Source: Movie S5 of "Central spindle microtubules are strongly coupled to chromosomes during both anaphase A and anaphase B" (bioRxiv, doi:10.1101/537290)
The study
The authors use live imaging, a femtosecond laser and electron tomography to study the microtubules lying between separating chromosomes (the central spindle) in anaphase, in human cells and in Caenorhabditis elegans mitotic and female meiotic spindles.

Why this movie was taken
It is a laser-cutting test in a C. elegans embryo in mitosis. The embryo is treated with gpr-1/2(RNAi), used to reduce the pulling forces from the cell cortex and keep the spindle steadier in focus. Green is GFP::tubulin (microtubules); magenta is mCherry::histone (chromosomes). For this experiment the laser cuts a plane perpendicular to the spindle axis, halfway between the separating chromosomes; cuts were made 30-60 s after anaphase onset. One panel, spinning disk confocal, single z-plane. The printed clock runs from -20 s to 40 s, with the cut at 0 s; 31 frames, so about 2 s apart. The stated image size is 30 x 13 µm.

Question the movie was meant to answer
What happens to the chromosomes and the spindle, and when, after microtubules between the chromosomes are cut?

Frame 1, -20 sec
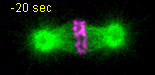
The embryo's mitotic spindle has just entered anaphase: the sister chromatids have come apart into two parallel histone-labelled plates, only about 1.3 µm apart and still joined in places at this resolution. Each plate is a flat band roughly 6 µm across, as expected for worm chromosomes, which are holocentric and bind microtubules along their length.

The two centrosomes, about 13.5 µm apart, carry the densest GFP::tubulin, with a dimmer core where the centrioles and their surrounding material probably sit. From each, microtubules fan toward the nearest plate, while sparser astral microtubules reach into the cytoplasm. Little tubulin is resolved in the narrow gap between the sisters, where the central spindle should become visible as they part.

In normal one-cell embryos, cortical dynein pulls on astral microtubules and draws the poles apart. Depleting GPR-1/2 weakens that pull, so forces generated within the spindle should contribute more to segregation. The cut, due in 20 s, tests what the microtubules between the sisters do. If they push the plates apart, severing them should stall separation; if they mainly restrain outward pulling, separation should speed up; if they contribute little, it should continue unchanged.

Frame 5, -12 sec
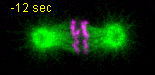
The sisters now separate cleanly, and they do so largely by moving within the spindle rather than simply riding apart with the poles. Over 8 s the gap between the histone-labelled plates widens from about 1.2 to 1.9 µm, while the centrosomes move apart by only 0.1-0.4 µm. Each plate therefore ends roughly 0.2-0.3 µm nearer its own centrosome, a small change but one seen on both sides. Spindle elongation (anaphase B) has long been thought to do most of the segregation in this embryo, but more recent work finds an early poleward movement of the chromosomes that becomes faster and longer-lasting when GPR-1/2 is depleted [PMC12621997]. Whether shortening kinetochore microtubules draw the plates poleward or microtubules between them push cannot be told before the cut.

The last contacts between the plates open in this interval. The joined end pulls open, and a chromatin mass that bridged the middle breaks from one plate and trails just inside the other, probably a chromatid or arm released slightly late. GFP::tubulin is still faint between the plates, so any early central spindle there remains sparse or unresolved.

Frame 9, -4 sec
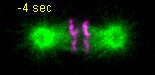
The sister plates keep separating, now with almost no help from pole movement, and they are already slowing. The histone-labelled plates go from about 1.9 to 2.4 µm apart in 8 s, at roughly 0.09 µm/s in the first half of the interval and nearer 0.06 µm/s in the second, while the centrosomes stay about 14 µm apart, moving no more than their diffuse outlines can resolve. Both plates come closer to their centrosomes, so the chromosome-to-pole distance is shortening. The plates may be drawn in from the pole side or pushed from the midzone; these frames cannot separate the two.

The late chromatin mass stays with its plate as a prong pointing toward the sisters, probably a chromatid end dragged behind the rest. Faint GFP::tubulin lies between the plates but no clear bundles. An uncut gpr-1/2(RNAi) embryo in this study also slows as its plates pass through these separations, so the response to the cut, 4 s away, has to be judged against a falling curve rather than a constant speed.

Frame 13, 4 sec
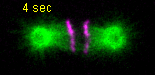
The cut does not stall segregation at once; the sisters first step apart, mostly on the side where tubulin is lost. Averaged along the plates, the histone-labelled gap reaches about 2.6 µm at 0 s and 3.0 µm at 4 s, roughly twice the pace just before and faster than an uncut gpr-1/2(RNAi) embryo in this study at this width. On one side GFP::tubulin between the plates falls at 0 s to near background, and there the gap opens from about 2.8 to 3.3 µm between 0 and 4 s. On the opposite side tubulin does not drop, and the gap gains only 0.1-0.2 µm. One plate therefore tilts toward its pole, whose centrosome also shifts outward slightly.

Dimming alone could be bleaching, but bleaching would not move a plate, so microtubules were probably severed on one side and spared on the other, where survivors may still tie the sisters together. The trailing chromatin, already shortening, folds into its plate on the severed side.

Recoil after release of a restraint, residual poleward pull or a mechanical kick from the laser could each give such a step. It does not look like immediate loss of a push, but 4 s is too short to decide.

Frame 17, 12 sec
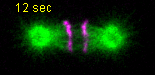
After the first step, separation slows and the sisters mainly even out, with the spared side of the plates catching up. There the histone-labelled gap widens from about 2.7 to 3.0 µm between 4 and 12 s, while the severed side stays near 3.3 µm, so about half of the tilt relaxes. Averaged along the plates, separation falls to roughly 0.02 µm/s and is close to zero over the last 2 s. An uncut gpr-1/2(RNAi) embryo in this study is also slowing at this width, but still moves at about 0.03 µm/s. The centrosomes do not move farther apart, staying near 14 µm, so the pole shift noted at 4 s was not the start of sustained elongation.

A lasting release from restraint therefore looks unlikely, because the extra speed is already spent. Loss of outward push from the midzone could explain the slowing, as could laser damage.

Faint GFP::tubulin returns first in the middle of the gap, matching its level before the cut by about 12 s, and only partly on the severed side, without resolved bundles. Microtubules may be regrowing or bleached tubulin may be exchanging, and this signal cannot distinguish them.

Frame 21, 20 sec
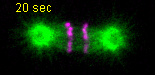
Sister separation has now stopped. The histone-labelled plates stay about 3.1 µm apart on average throughout these 8 s. The side that lagged after the cut opens from about 3.0 to 3.2 µm, while the severed side closes from about 3.3 to 3.1 µm, so the plates become parallel without moving farther apart. The centrosomes remain roughly 14 µm apart with no outward movement, so the spindle is not elongating either.

This pause is the clearest departure from normal movement. An uncut gpr-1/2(RNAi) embryo in this study, whose poles are just as still at this width, gains about 0.25 µm in the same time without pausing. Weak cortical pulling therefore does not account for the stop; loss of a midzone push would, though laser damage could too.

Faint GFP::tubulin persists between the plates, still reduced on the severed side but now brighter than before the cut on the spared side. If microtubules are regrowing there, they are probably not yet numerous or organised enough to move the chromosomes.

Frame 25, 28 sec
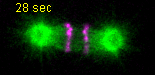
The sisters start separating again, unevenly and without clear spindle elongation. The spared side gains most, its histone-labelled gap opening from about 3.2 to 3.6 µm, while the severed side gains about 0.2 µm and the middle about 0.3 µm. Averaged along the plates the gap goes from 3.1 to 3.4 µm, about 0.035 µm/s. That is slower than before the cut, but at least as fast as an uncut gpr-1/2(RNAi) embryo in this study at this width, about 0.03 µm/s, so the movement has recovered for its stage of anaphase.

Most of the opening on the spared side comes from one end of one plate swinging toward its pole. The spindle axis also turns by a degree or two, which explains part of that swing but not the wider gap. The centrosomes stay about 14 µm apart, with any change too small to resolve.

The stall at 20 s was thus a pause. GFP::tubulin between the plates is now stronger on the spared side than before the cut, even though it is falling between plates and poles, and that is the side opening fastest. Regrown or added midzone microtubules could be restoring a push, although a pull from the pole side would look the same and no bundles are resolved.

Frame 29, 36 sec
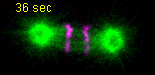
The sisters keep drifting apart, so the movement that resumed after the pause is lasting, though a little slower. The histone-labelled gap on the spared side goes from about 3.6 to 3.8 µm and the middle gains about 0.2 µm, while the severed side holds near 3.3 µm. The average, about 0.02 µm/s, is close to the 0.02-0.03 µm/s of an uncut gpr-1/2(RNAi) embryo in this study at this width, so most of the difference from the speed before the cut is the ordinary slowing of anaphase. The centrosomes stay about 14 µm apart, so the spindle is not clearly elongating.

The GFP::tubulin between one plate and its centrosome thins while the centrosome stays bright, which could mean that microtubules there are disassembling, though a small focus change could do the same. Between the plates GFP::tubulin remains faint and largely unbundled, strongest along the spared side, which keeps opening, and weakest along the severed side, which does not. This match fits local pushing by midzone microtubules, but it is a correlation in one spindle, and shortening kinetochore microtubules could still contribute.

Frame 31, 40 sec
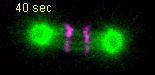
The sisters are still separating slowly as the movie ends. Over these last 4 s the histone-labelled gap creeps from about 3.55 to 3.6 µm, a step near frame-to-frame jitter but in line with the preceding pace, and the centrosomes remain near 14 µm apart. Faint GFP::tubulin spans the gap, with a hint of thin strands on the spared side, perhaps surviving or regrown microtubules, but no robust central spindle has formed.

Since just before the cut, the plates have gained about 1.2 µm in 44 s, only slightly less than the roughly 1.3 µm an uncut gpr-1/2(RNAi) embryo in this study gains from the same width. The cut therefore changed the timing, with an early step and then a pause, more than the distance covered.

In embryos with intact cortical pulling, severing the midzone makes the poles separate faster [PMC12621997]; their failure to do so here fits weakened pulling. The pause fits midzone microtubules normally pushing the sisters apart, and later work from related experiments assigns first-division segregation to microtubules growing between the chromosomes [PMC13448692]. It is not proof, because the cut was incomplete and laser damage was not controlled for.

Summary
In this one-cell-stage-type mitosis, microtubules from two centrosomes hold chromosomes that bind along their length, so sister chromatids travel as plates. From -20 to -4 s the histone-labelled plates separated from about 1.2 to 2.4 µm, already slowing, while the poles, about 14 µm apart, gained no more than 0.4 µm. A late chromatin mass was drawn into its own plate. At 0 s, tubulin between the plates dropped to near background on one side and hardly at all on the other. The severed side stepped open within 4 s; mean separation then slowed and stopped from about 10 to 20 s, near 3.1 µm, while the spared side caught up. From about 22 s the plates moved apart again, reaching about 3.6 µm at 40 s. The poles did not spring apart. Tubulin between the plates recovered partly on the severed side and rose above its starting level on the spared side.

Over the whole movie the chromosome-to-pole distance fell by about 1 µm on each side, so pole movement supplied no more than about a fifth of the separation.

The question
Partly answered. After the cut the plates stepped about 0.4 µm apart in 4 s, paused for about 10 s, then resumed at 0.02-0.035 µm/s; the spindle stayed about 14 µm long. Movie S4, an uncut gpr-1/2(RNAi) embryo, is the useful comparison: it also slows with time, but at the same widths it never pauses and moves at about 0.03 µm/s with poles just as still. The cut's signature is therefore the step and the pause, not the lower late speed, since separation resumed at about the uncut rate and the total gain over 44 s was nearly normal (about 1.2 against 1.3 µm). The pause favours midzone microtubules helping to push chromosomes apart, with recovery as they regrow, and argues against their mainly acting as a lasting brake. It is not decisive: this is one spindle in one plane without a sham cut, the cut looks incomplete, the early step is unexplained, and the movie's stated size and proportions leave about 10% uncertainty in distances, though not in the pause.

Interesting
1. The chromosomes approach both poles by about 1 µm, and Movie S4 shows nearly as much without a cut, so this comes with reduced cortical pulling rather than with the laser. Midzone pushing may drive plates poleward; alternatively, recent work ascribes poleward movement in gpr-1/2-depleted embryos to the microtubule depolymerase KLP-7 [PMC12621997]. I am fairly sure of the shortening, not its cause. Repeating the cut without KLP-7 would help separate the two.

2. The two sides of the plates behave according to their tubulin: the depleted side steps open by 4 s and then gains almost nothing, while the spared side opens later and keeps opening as its tubulin rises. Midzone microtubules may act locally along holocentric chromosomes, first tying and then pushing. The pattern is clear; the cause is a guess. Deliberate half-width cuts, with bleach-only controls, would test it.

3. The spindle axis turns by roughly 10° between -20 and 40 s, mostly in the same direction. The uncut spindle in Movie S4 also turns slowly, by several degrees over 200 s, so the cut is not needed for it. Residual, unbalanced cortical pulling could do this, as could rotation of the whole embryo. I am confident of the turn only. Imaging the cortex alongside, and depleting dynein further, would separate these.

